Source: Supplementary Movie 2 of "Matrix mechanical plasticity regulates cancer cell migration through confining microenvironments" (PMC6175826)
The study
The authors embed human breast cancer cells in 3D hydrogels made of two interpenetrating networks, alginate and reconstituted basement membrane matrix. The gels are nanoporous and have similar stiffness, but differ in mechanical plasticity, meaning how much deformation stays after a force is removed. The authors test whether plasticity affects cell shape and movement.

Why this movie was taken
It is one of a set of tracking movies comparing gels. Here MDA-MB-231 cells are in the low-plasticity gel with vehicle alone (DMSO, no inhibitor), in medium with serum and 50 ng/mL EGF. Red is RFP-LifeAct, which labels F-actin. White squares and small white marks are overlays from the tracking software, which follows cell centroids; the colour bar at lower right is labelled Time. Single panel: a 3D view of a confocal stack spanning 40 µm in depth, with a grid. Images were taken every 10 min; the printed clock runs from 0:00 to 14:30 h. Scale bar 50 µm. The condition is known from the movie number; no label in the frames states it.

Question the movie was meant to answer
Do cells in this gel change position over the recording, and if so, how many and how far?

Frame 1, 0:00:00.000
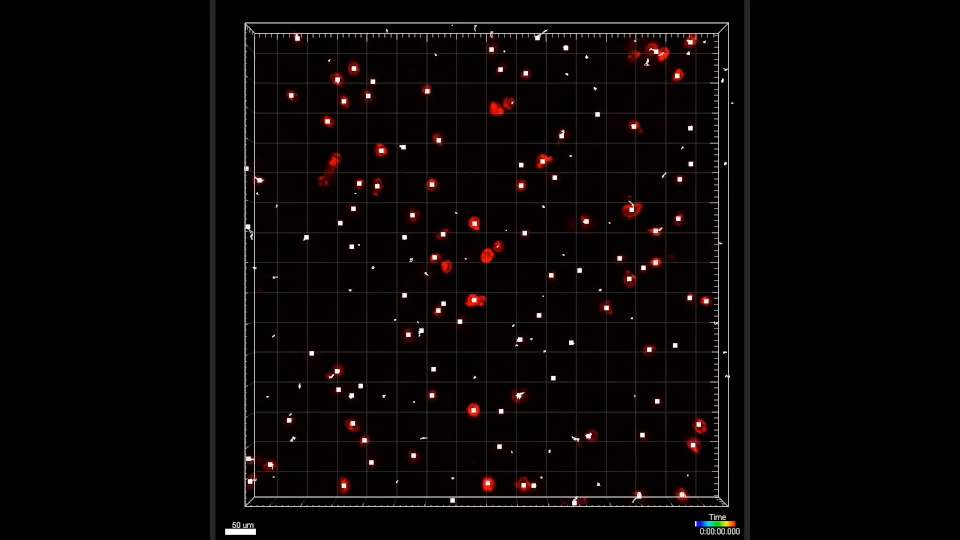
MDA-MB-231 cells, invasive and mesenchymal-like breast cancer cells, sit singly or in small groups inside a gel whose pores are far smaller than a cell body. Basement membrane proteins such as laminin offer integrins a grip, while serum and EGF stimulate actin assembly and protrusion. Mammalian cells have no enzyme that cuts alginate, so proteolysis alone probably cannot clear a path. A cell would have to push the network open with actin and myosin forces, and the opening would have to persist. In this low-plasticity gel most deformation should spring back, so the movie tests whether stimulated cells can still move their bodies without inhibitor.

At the start, most cells are compact and round, about 15 to 20 µm across, with a few of 25 µm or more. In the larger ones LifeAct outlines a rim of cortical F-actin, as expected of a confined cell under cortical tension. A few depart from this: some have a short blunt bulge, several sit as touching pairs, and one actin-rich body is elongated, perhaps two neighbouring cells. I see no long, thin invasive protrusions, though fine ones could be missed at this magnification. Track marks already lie at many spots with no visible cell, so the software has probably drawn each cell's whole path in advance. Most of these paths are only about 5 µm long, already a hint of little travel that the coming hours must confirm.

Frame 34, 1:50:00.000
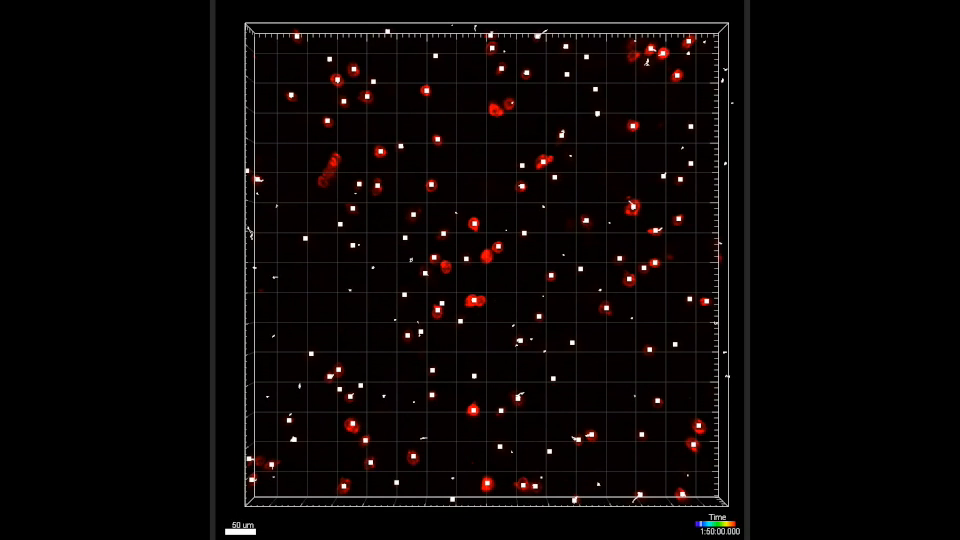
Over nearly two hours the cells keep remodelling their actin cortex but hardly shift their bodies. Nearly all are still in their original neighbourhoods, with centroids typically displaced by only 1 to 3 µm, well under a cell diameter. The cell with a lopsided F-actin rim, toward the right side of the gel, becomes more compact and moves about 5 µm. Another, in the lower middle, wavers around its starting point rather than heading anywhere.

Small bulges and rim changes without net travel suggest that contractility and protrusion are active, but the gel probably recoils before an opening can hold. Weak adhesion or simply too little time would look similar so far. The elongated actin-rich body now looks more continuous along its length, yet its ends have not advanced, so one cell or two remains unresolved.

About a tenth of the cells brighten clearly where they sit, and new tracking squares appear beside them. Because whole paths are drawn in advance, a mark waiting at the spot does not show whether a cell was there all along. The shortness of those marks does show that none has come in from the side, so rising LifeAct signal or entry from another depth is left.

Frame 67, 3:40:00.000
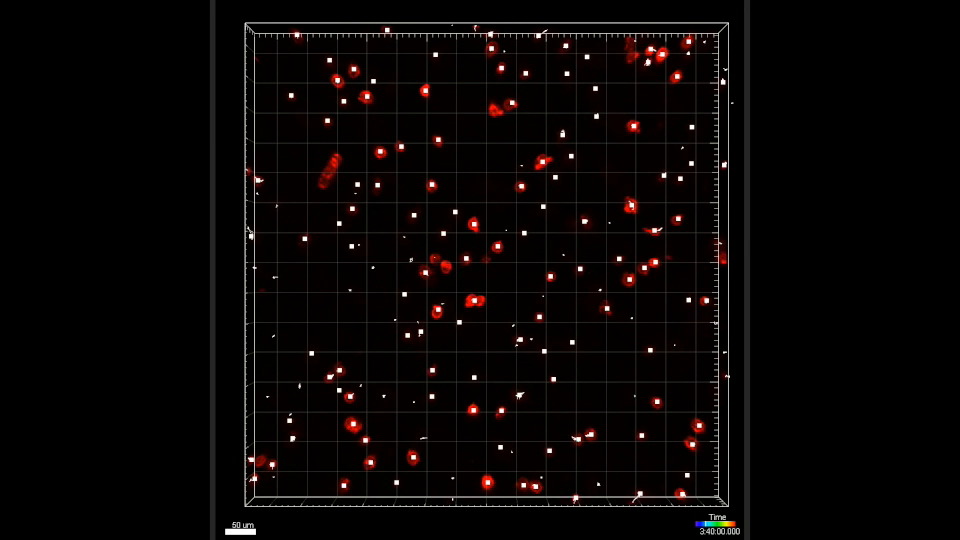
The population stays caged: after almost four hours, nearly every cell body remains within about 3 µm of where it stood at 1:50, so cortical activity still isn't becoming travel. The lobed cell right of centre reshapes its F-actin-rich lobes but keeps its centre in place, and the large cell with the uneven rim shifts only about 3 µm. These cells probably push and contract against a network that springs back, although weak adhesion remains possible.

One cell does change abruptly. The strongly labelled, F-actin-filled cell beside a smaller neighbour, near the centre, is still complete at 3:30 and only a faint remnant at 3:40, while its neighbour stays put. Loss of nearly the whole LifeAct signal within one ten-minute step fits membrane rupture and lysis. Slow escape in depth would dim it gradually, so it seems much less likely, though nothing here reports death directly. Several weakly labelled cells elsewhere do dim gradually in place while others brighten.

The elongated body now has a near-continuous F-actin outline, about 65 µm long, favouring one cell or a closely joined pair, yet its ends have not clearly advanced.

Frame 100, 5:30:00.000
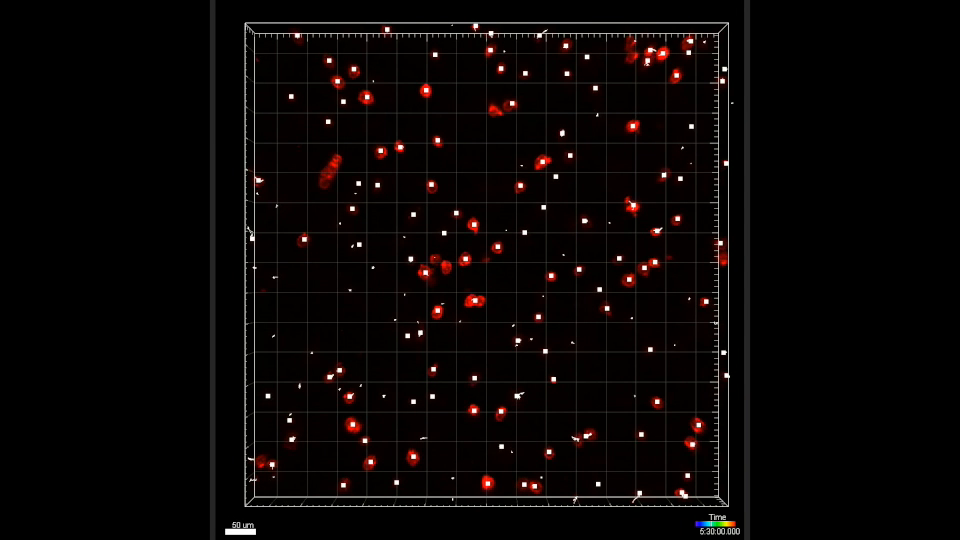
The cells are still caged after five and a half hours: they reshape their actin cortex without relocating, and most bodies sit within about 5 µm of where they were at 3:40. The large cell with the uneven rim, toward the right side of the gel, now pushes a short F-actin-rich lobe to one side while its centre shifts only about 3 µm. Just below it, a flattened cell becomes more compact almost on the spot. Both fit cells that can generate force but cannot keep the space they open, so general inactivity is unlikely; poor adhesion is not excluded.

A few weakly labelled cells, including one toward the left side, show clearer F-actin rims without lateral travel. Cortical assembly, rising reporter or a small move in depth could each explain this.

The cell that faded near the centre stays a faint remnant in place, which favours lysis over escape. The elongated body now shows a narrower and a broader compartment, making a joined group more plausible again; its ends have not advanced.

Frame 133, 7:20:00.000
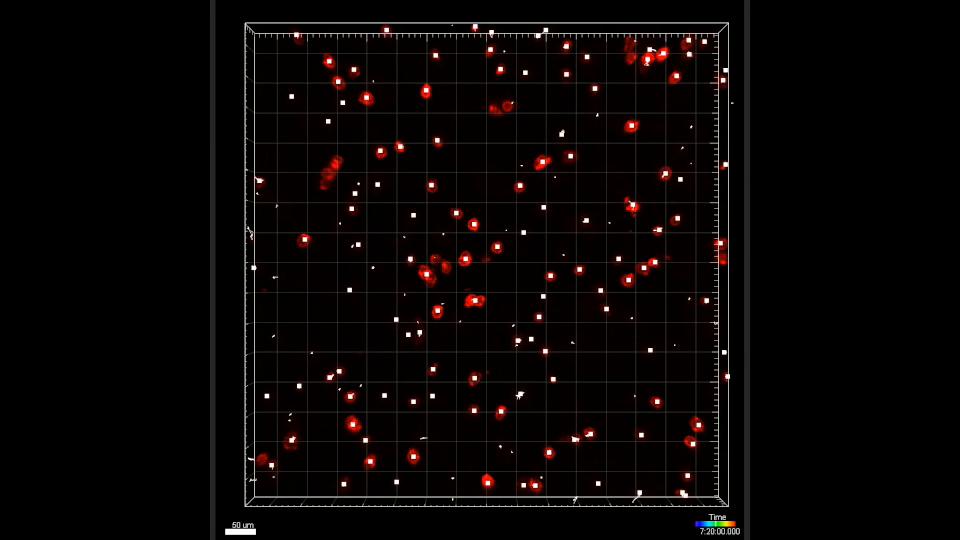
The cells are still confined past seven hours. Nearly all bodies lie within about 3 µm of their 5:30 positions, even where the cortex is visibly active. The large cell with the uneven rim keeps its F-actin-rich lobe, but its body does not follow. In the cluster left of centre, a second actin-labelled body emerges against one cell, whose own centre shifts only about 2 µm. It begins as a blurred haze and over about two hours acquires a rim and nearly the size of a cell. That gradual sharpening favours a neighbour coming into view from another depth over a lobe pushed out by the first cell, though a bulge isn't excluded.

The clearest shape change I can follow is in one of a pair in the upper middle. At 5:30 it still has a side lobe, about 25 µm from end to end, and by 7:20 it has withdrawn this and rounded into a clear cortical ring about 19 µm across. Its outline's centre shifts about 5 µm, as expected from the lobe's retraction rather than directed migration.

The elongated body now resolves into about three compartments with its ends unmoved, favouring a joined group over one stretched cell. Several faint cells gain clearer rims in place, so rising reporter, cortical actin or entry in depth remains plausible.

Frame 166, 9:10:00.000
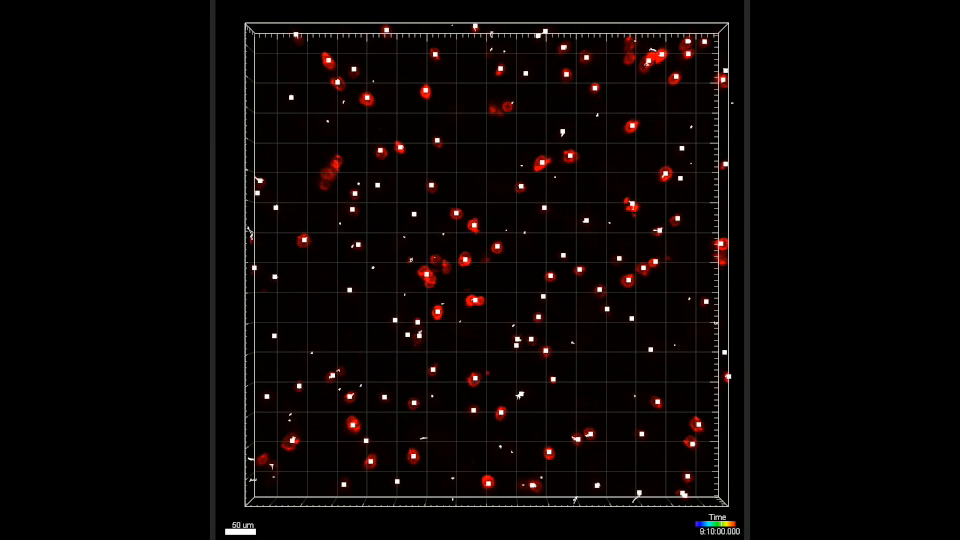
The cells are still confined after nine hours, even as several change shape and F-actin organisation. Nearly every body I can follow stays within about 3 µm of its 7:20 position. Near the upper left, a cell already slightly oval lengthens from about 27 to 33 µm at constant width, and the lobed cell right of centre redistributes its actin-rich lobes, yet neither centre moves more than a few micrometres. Polarisation without travel fits a gel that yields slightly but doesn't hold an opening, although the oval cell is also brightening, so part of its growth may be the cell coming into view.

Beside that lobed cell, a faint neighbour gradually acquires a strong, wider F-actin rim almost on the spot. Cortical assembly or spreading is possible; rising reporter or a small move in depth would look similar.

A labelled cell near the top of the gel, left of its middle, is intact at 8:20 and nearly gone at 8:30. As with the cell lost near the centre earlier, disappearance within a single ten-minute step fits lysis better than migration or slow movement out of the imaged depth.

The elongated group is unchanged.

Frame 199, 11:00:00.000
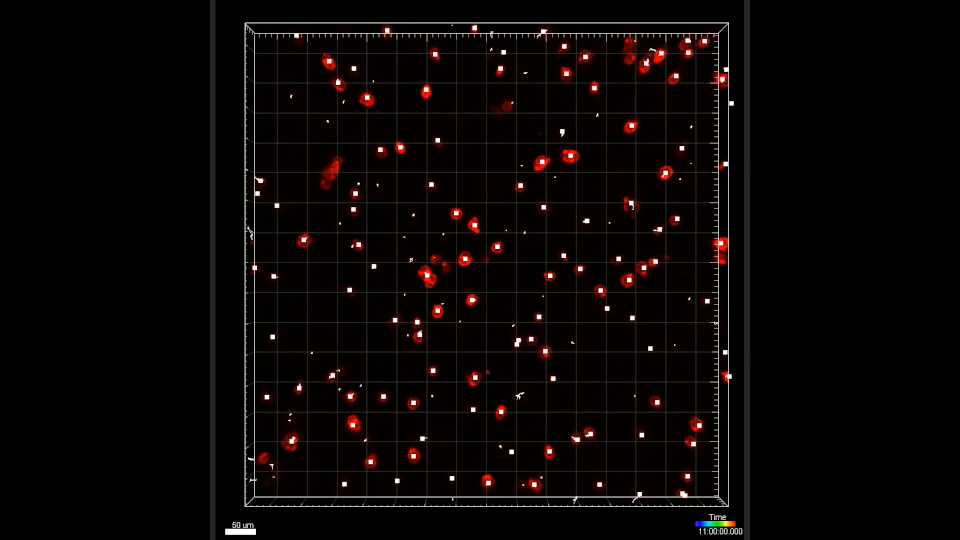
The cells remain caged at eleven hours, and the clearest changes are losses of signal rather than travel. The oval cell near the upper left stays about 32 µm long through 10:50 and shortens only slightly at 11:00, with its centre nearly fixed. The neighbour of the lobed cell right of centre widens into an angular, F-actin-rich outline by about 10:00 and keeps it, still in place.

Two actin-filled bodies vanish abruptly. In the upper-right cluster, the strongly labelled body bridging two cells is there at 9:50 and gone at 10:00, leaving a gap that could pass for cells drawing apart. Near the centre, the smaller partner of a touching pair is intact at 10:10 and gone at 10:20, while its partner stays. Single-step losses like these fit rupture of individual cells; bleaching or a general shift in depth would also dim their neighbours.

The large cell with the uneven rim, toward the right side, instead dims over about an hour from 10:00 and breaks into separate F-actin patches where it sits, suggesting a slower death. One of the pair in the upper middle fades gradually, which death or movement in depth could explain. Some immobility may therefore reflect failing cells, but not that of the active reshapers.

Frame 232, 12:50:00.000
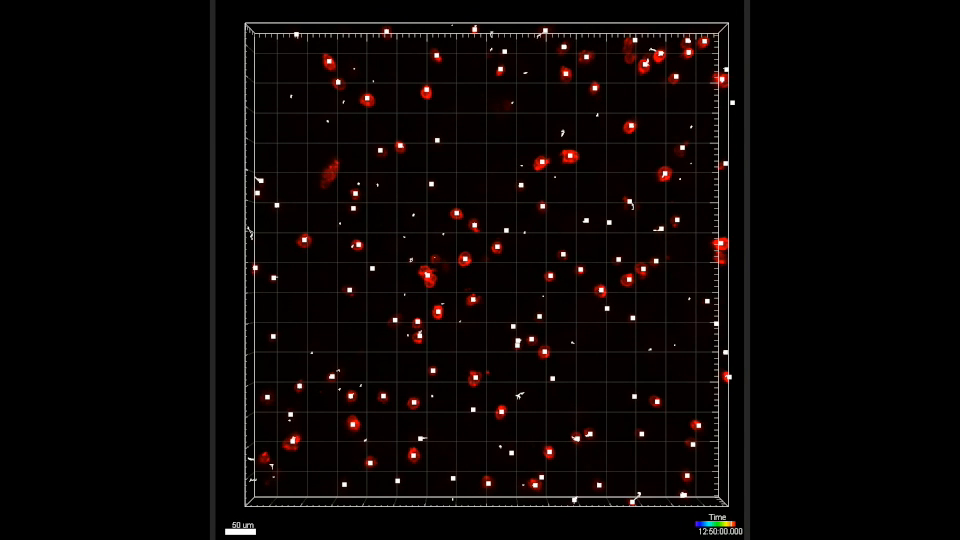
The cells remain caged at nearly thirteen hours: almost every surviving body lies within about 3 µm of its 11:00 position. The cortex still works in place. A cell near the lower left goes from a ring to an oblique, lopsided outline. Near the right edge, toward the bottom of the gel, a ring-shaped cell contracts from about 27 to 21 µm long between 11:30 and 11:50 and stays compact, its centre moving only about 2 µm. Shape changes still don't move the body, as expected if the network recoils, though weak grip could contribute.

Signal loss now dominates: about an eighth of the cells dim clearly and none brightens to match, whereas gains had outnumbered losses since the start. The fragmenting uneven-rim cell toward the right shrinks to a faint remnant where it sits, strengthening the case for death. The surviving partner of the upper-middle pair fades almost completely, two faint cells left of centre dim, and the rounded cell with a small tail just above the middle loses much of its signal, so its smaller outline need not mean that it contracted. Movement in depth remains possible for these gradual cases. The elongated group also dims and its compartments become harder to separate, but its ends do not advance.

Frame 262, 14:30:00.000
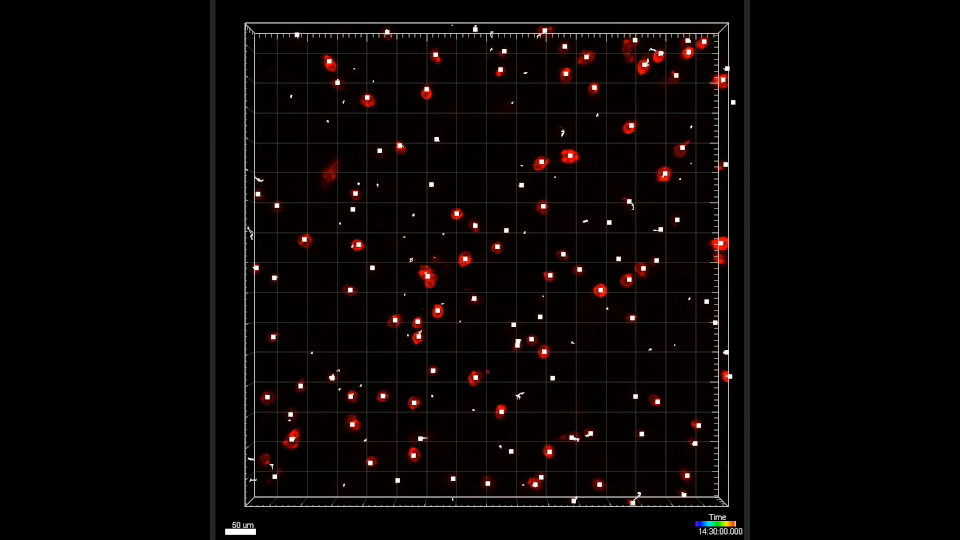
The cells end the recording still caged: over this last interval nearly every body I can follow stays within about 3 µm of its place at 12:50. Cortical actin remains active. The lopsided cell near the lower left redistributes its outline and shifts its centre about 4 µm, staying about 35 µm long, and a cell in the upper right gains a clearer F-actin rim with a short projection by 14:30, without its body following. A cell left of centre also gains a rim in place, though a small move in depth could look similar.

Signal loss continues: a cell just below the centre fades almost completely over about an hour and a half. The elongated group dims further, so that only the middle of it, about 35 µm, remains clearly visible. That is loss of signal from its ends rather than retraction I can demonstrate, and its cell number stays unresolved.

Over 14.5 hours, then, I could follow no cell travelling clearly beyond about one diameter, and the trails that were drawn in advance have proved right: most cells end within about 5 µm of where they were first tracked. Elastic recoil of the gel fits this, but weak grip and declining health remain possible; only the higher-plasticity gel can test whether plasticity is the cause.

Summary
MDA-MB-231 cells can generate force through actin assembly and myosin contraction, but to advance through a nanoporous gel they must hold an opening. At 0:00 most are compact cells with F-actin rims. Over 14.5 hours they reshape with little displacement. One of an upper-middle pair withdraws a lobe and rounds by 7:20, a cell near the upper left lengthens by 9:10, the neighbour of the lobed cell widens into an angular outline by 11:00, and a lower-right cell contracts at 11:30–11:50, all nearly on the spot. This fits a low-plasticity network that springs back, although weak grip is not excluded. Meanwhile four actin-filled bodies vanish, each within one ten-minute step (by 3:40, 8:30, 10:00 and 10:20), and the uneven-rim cell lobes, fragments and fades. Many other cells brighten or fade gradually in place.

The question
Cells barely change lateral position. Of about 150 tracks lasting at least four hours, the median net shift is about 2 µm, nine in ten stay under 5 µm, and only one exceeds 10 µm. That one is the uneven-rim cell, at about 15 µm, partly while failing. A few trails at the gel's edges reach about 15 µm, but their cells are too faint to verify. The trails are drawn complete from the first frame and agree: most span about 5 µm. So the answer on sideways travel is clear. "How many" is less exact, because tracks start and stop as cells brighten and fade, and movement in depth is hard to see.

This movie alone cannot show that plasticity is the cause. Measured the same way, the companion high-plasticity movie has more movers: median about 4 µm, about 15 of 100 tracks beyond 10 µm, the farthest about 24 µm. The companion low-plasticity movie with protease inhibitor resembles this one (median 2.4 µm, none beyond 10 µm). Both comparisons fit plasticity as the limit, but each is a single field.

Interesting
First, of about 105 clearly visible cells, about 48 at least double in brightness between start and end and about 37 fall to half or less, without moving sideways. Slow movement of the gel in depth could produce both. But it should also spread or converge cells in this perspective view, and I find no such trend (equivalent to less than about 3 µm of depth if the drawn box is the 40 µm stack). Gains also outnumber losses until about 11:00, then losses dominate. Death combined with rising reporter is the alternative. I am sure of the pattern but not of its cause. Embedded beads, deeper stacks and a constitutive nuclear label would separate these.

Second, the four abrupt losses have no counterpart among arrivals: no comparable whole body appears in one step. One-way, single-step loss fits rupture of individual cells, perhaps already unhealthy, since at least two were uniformly filled rather than rimmed with LifeAct. Confidence is moderate; a membrane-permeability dye would test it. The uneven-rim cell fails differently, lobing from about 4:40 and dimming from about 10:00, so its lobes may be early death-associated blebbing rather than attempted migration. A caspase reporter would time death against lobing.

Third, the cluster left of centre gains a second rimmed body by 7:20–8:20 and keeps it through 14:30. Because it starts as a blurred haze and sharpens, a neighbour coming into view is likelier than a stable protrusion; division is not excluded. Nuclear and membrane labels would count the cells, and bead displacement would show whether the gel there stays deformed.

